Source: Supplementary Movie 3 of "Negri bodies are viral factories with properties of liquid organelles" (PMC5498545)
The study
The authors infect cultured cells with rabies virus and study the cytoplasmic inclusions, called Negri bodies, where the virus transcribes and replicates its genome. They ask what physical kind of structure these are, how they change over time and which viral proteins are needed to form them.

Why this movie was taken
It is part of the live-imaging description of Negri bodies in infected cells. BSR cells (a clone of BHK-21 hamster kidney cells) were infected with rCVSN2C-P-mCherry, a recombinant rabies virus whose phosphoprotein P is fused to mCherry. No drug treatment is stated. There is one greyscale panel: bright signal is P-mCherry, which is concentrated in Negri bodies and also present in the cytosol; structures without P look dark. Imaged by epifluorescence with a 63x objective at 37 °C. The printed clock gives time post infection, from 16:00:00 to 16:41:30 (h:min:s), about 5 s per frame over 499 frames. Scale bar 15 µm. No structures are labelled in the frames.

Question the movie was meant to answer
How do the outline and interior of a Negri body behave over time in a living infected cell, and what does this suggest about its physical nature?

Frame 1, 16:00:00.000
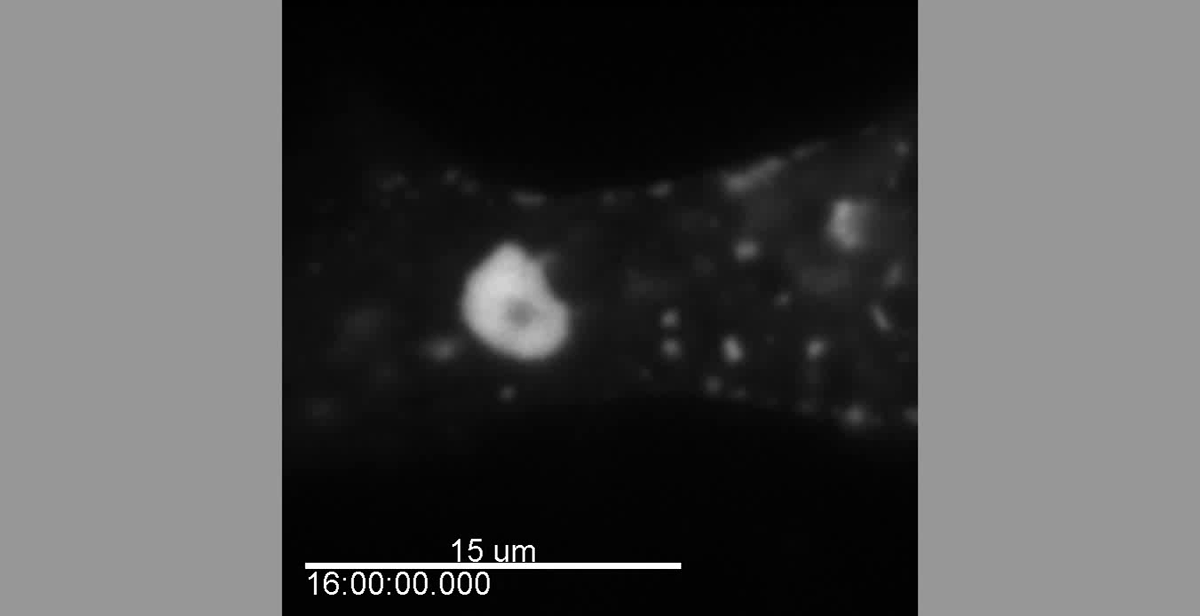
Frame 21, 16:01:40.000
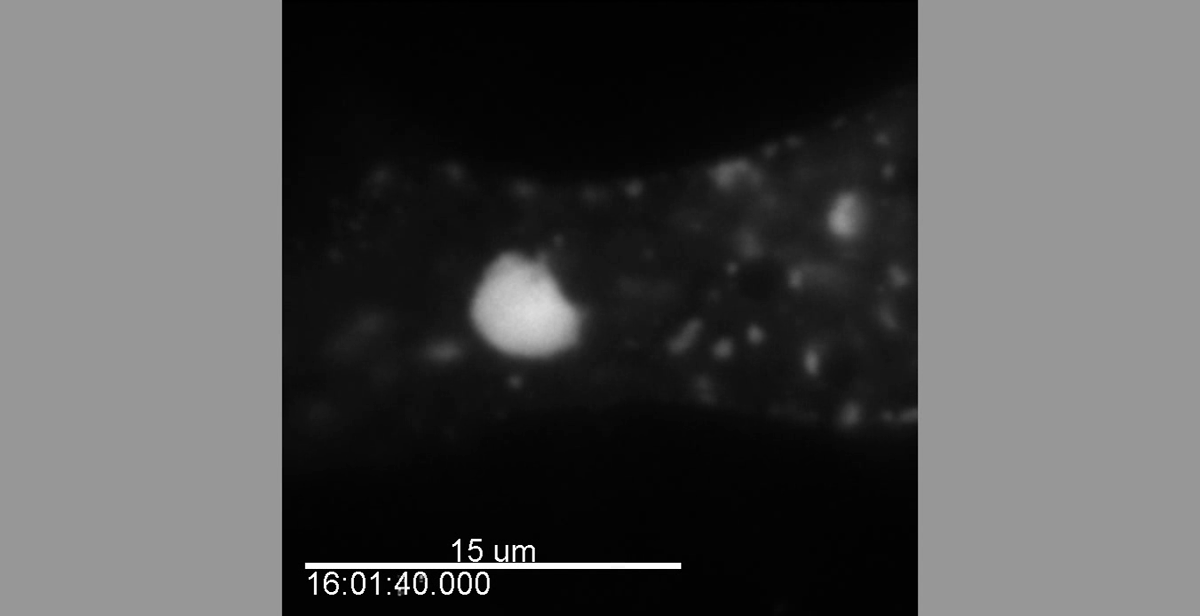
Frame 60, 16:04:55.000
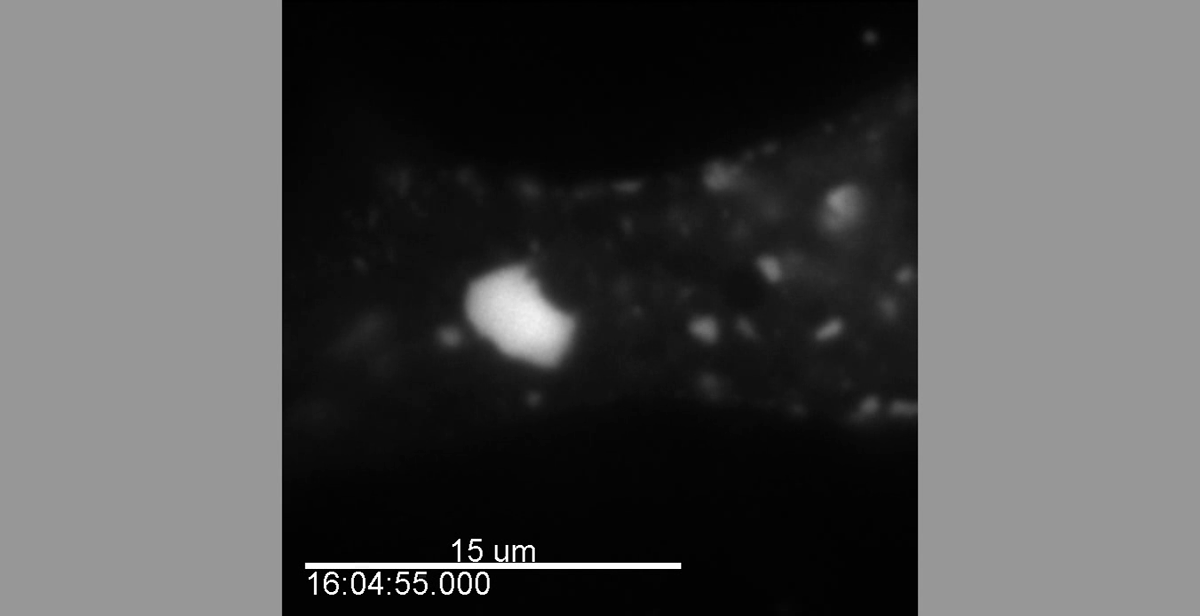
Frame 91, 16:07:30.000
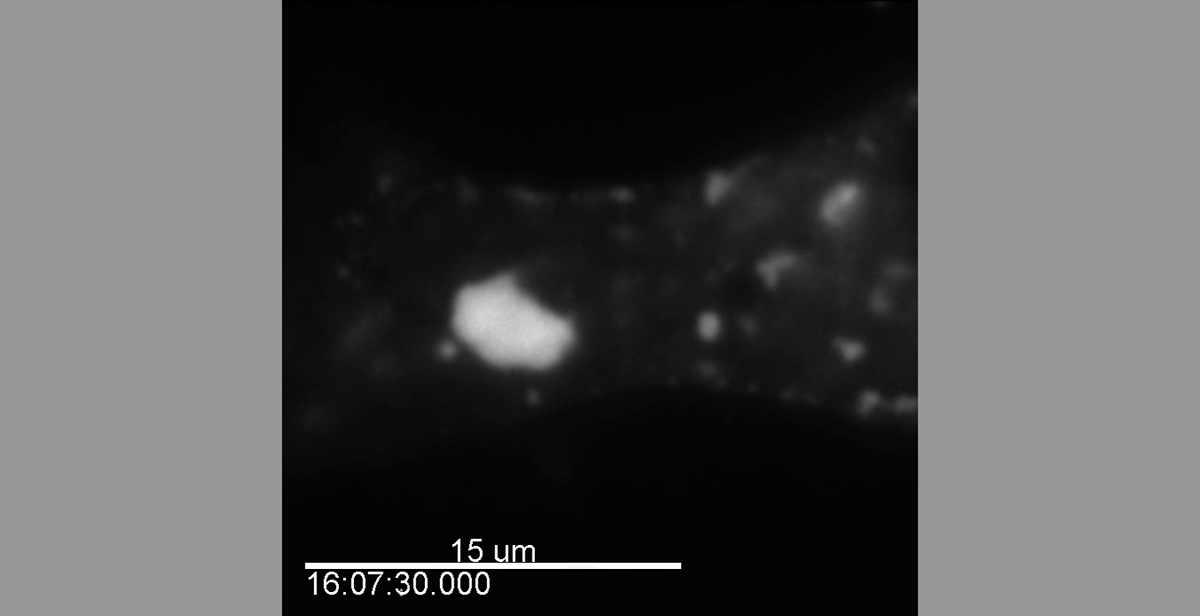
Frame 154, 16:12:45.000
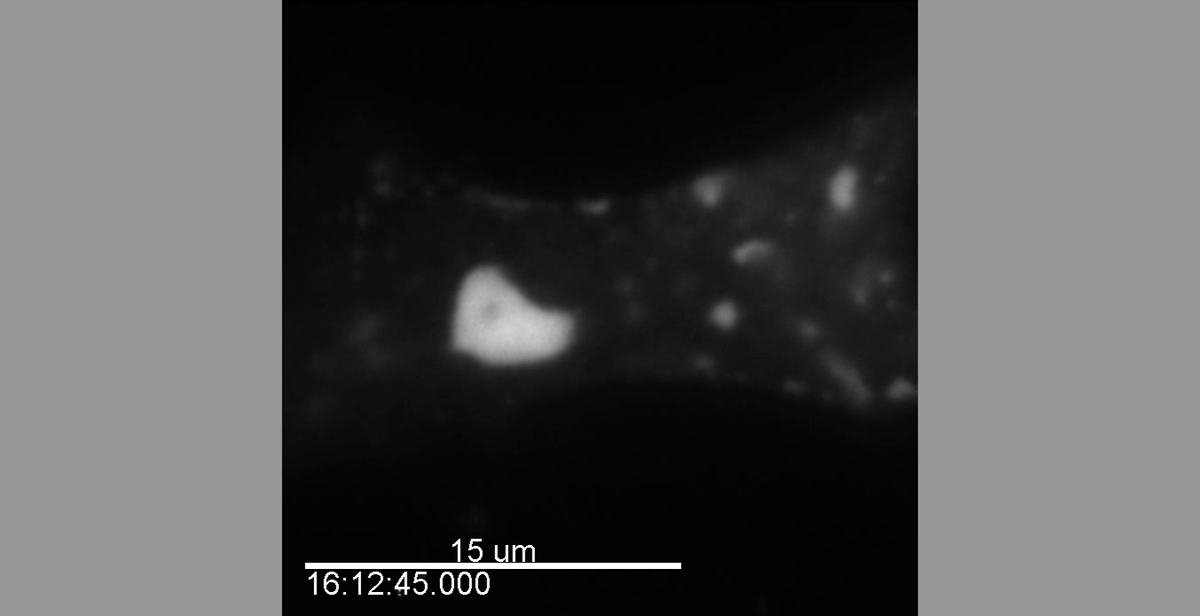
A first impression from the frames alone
A P-poor pocket crosses the Negri body in bursts and leaves through a rim that heals. Seen: the pocket, about 1 µm wide, rests near the middle, makes short runs of about 1 µm (one reversed), sits behind a thin rim at frame 15 and is gone at frame 21, with an almost smooth flank. Known: a trapped fluid droplet in a passive liquid drop should diffuse or drift smoothly, whereas motor cargo alternates rests and runs. Inference: a membrane vesicle or other motor-linked cargo may pass through the condensate, so the viral factory would be permeable to organelle traffic. Alternatives are flow inside the drop, a pocket of another condensed phase such as stress-granule protein, or an object passing above or below the body.

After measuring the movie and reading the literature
A dark bubble moves jerkily out of a viral factory
In one rabies virus factory, a dark round pocket about 1 µm wide sat still, jumped three times and vanished at the edge within a minute and a half; the source paper already reports such crossing bubbles and calls them probable vesicles, and the only other long-lived pocket we could track (in the same body) did not jump this way.

No test of cause was possible: there is no membrane or microtubule label, no drug and one focal plane. What follows is one Negri body in one cell, with two trackable pockets.

The first pocket is real. A round, P-poor spot about 1 µm wide lies in a 4-5 µm body, 29-38 % darker than its surroundings, without saturation or repeated frames. For five intervals it moves 0.03-0.12 µm per 5 s. It then jumps 0.71 µm towards the right flank, returns over two frames, pauses, jumps 1.00 µm outward and stops behind a thin bright rim. After the body outline is registered for shift and rotation the large steps remain 0.73, 0.59 and 1.00 µm. A single Gaussian walk rarely gives such uneven steps (p = 0.003-0.007), but the test was chosen afterwards and has 15 steps. There is no step persistence.

The pocket disappears by frame 19, slightly earlier than first described. A partly open ring shows at frames 17-18, then the site is bright again. It cannot be followed in the dim cytosol, so leaving the focal plane is possible.

The second pocket, frames 355-402, counts against a general rule. A notch presses into the flank and closes behind it, and the pocket then stays near the upper left edge. Its first 25 steps are at most 0.30 µm and fit a Gaussian walk. Bursts are thus 1 of 2 pockets.

The best reading is still a P-excluding vesicle or organelle in, or indenting, a liquid body (about 60 %); that motors caused the jumps is about 40 %. Cytosol trapped by a closing notch, a G3BP-type inclusion such as the paper shows and an indentation in z remain. The published EM sections at 8 and 16 h show no internal vesicle (Fig. 1h), although few are displayed.

The phenomenon is in the source paper. It says bubbles sometimes cross Negri bodies and that their directionality suggests trafficked vesicles, an idea that came from a referee. Fig. 2c shows the second pocket's entry, not this one. The Supplementary Information adds only the movie legend. The rest, jump and reversal of one pocket are the only unpublished part, and the reversal qualifies 'directionality'.

Other movies give 0 repeats of 5, but four are saturated and the fifth is a small uninfected condensate. The nearest separate paper opened shows rest-and-hop motion of VSV inclusion bodies and of endosomes, not of one inside the other. Membrane and tubulin labels, fast 3D imaging and nocodazole would decide.

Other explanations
1. Trapped cytosol carried by local flow or squeezing, 17 %. For: the body is strongly reshaped and pocket 2 forms by closure of a notch, which could trap cytosol. Against: 0.6-1.0 µm steps with outline shift of 0.15 µm or less. Internal flow not measured.
2. Stress-granule-like (G3BP) inclusion, 12 %. For: mobile G3BP puncta inside a Negri body in the source paper (Fig. 3, Supp. Movie 5). Against: smaller by eye, no exit seen at 1-min sampling; different cell line and overexpression, so not excluded.
3. Finger of an organelle or cell structure indenting in z, withdrawn at 'exit', 8 %. For: one focal plane; a tail-like extension of pocket 2 at frames 378-381. Against: lateral rim in frames 11-16.
4. Diffusion with one mobility, under 3 % for pocket 1; pocket 2's first 25 steps do not exclude confined random motion.
5. Imaging artefact, under 1 %.

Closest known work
Nearest: PMC5498545 (source, opened by passages): same movie, same phenomenon, same vesicle and permeability reading. Left as new: the rest/jump/reversal kinetics and closing rim of one pocket, not a new phenomenon. PMC10939199 (opened by passages): VSV inclusion bodies and early endosomes each show confined states with hops; same kind of motion, not an organelle inside a viral body. PMC9767369 (opened by passages): RABV N/P condensates, wetting of membranes and late ER wrapping; no bubble transit in the passages read. PMC12366689 (opened by passages): plant rhabdovirus P condensates recruit ARF1/PI4KB; no transit in the passages read. PMC7835873 (review, opened by passages): no hit on bubble or vesicle transit. Six open-access title/abstract searches found no separate tracked transit through a viral condensate; this is a limited search.

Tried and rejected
Step test repeated on pocket 2: first 25 steps Gaussian-compatible; whole-track heavy tail (p = 0.006-0.013) not used because of possible target switching. Step persistence in pocket 1: none (0.01). Following the object outside after exit: nothing distinguishable in dim cytosol, uninformative. Area loss at exit: not specific. Other movies: saturation blocks the test; high 'depth' values there are not interpretable in saturated, irregular bodies. Detections at frames 86-92, 178-190 and 439-451 are outline notches or target switches. Summed intensity over frames 1-39 changes by under 2 %, against a bleaching or gross focus jump. One script returned nothing and was rerun.

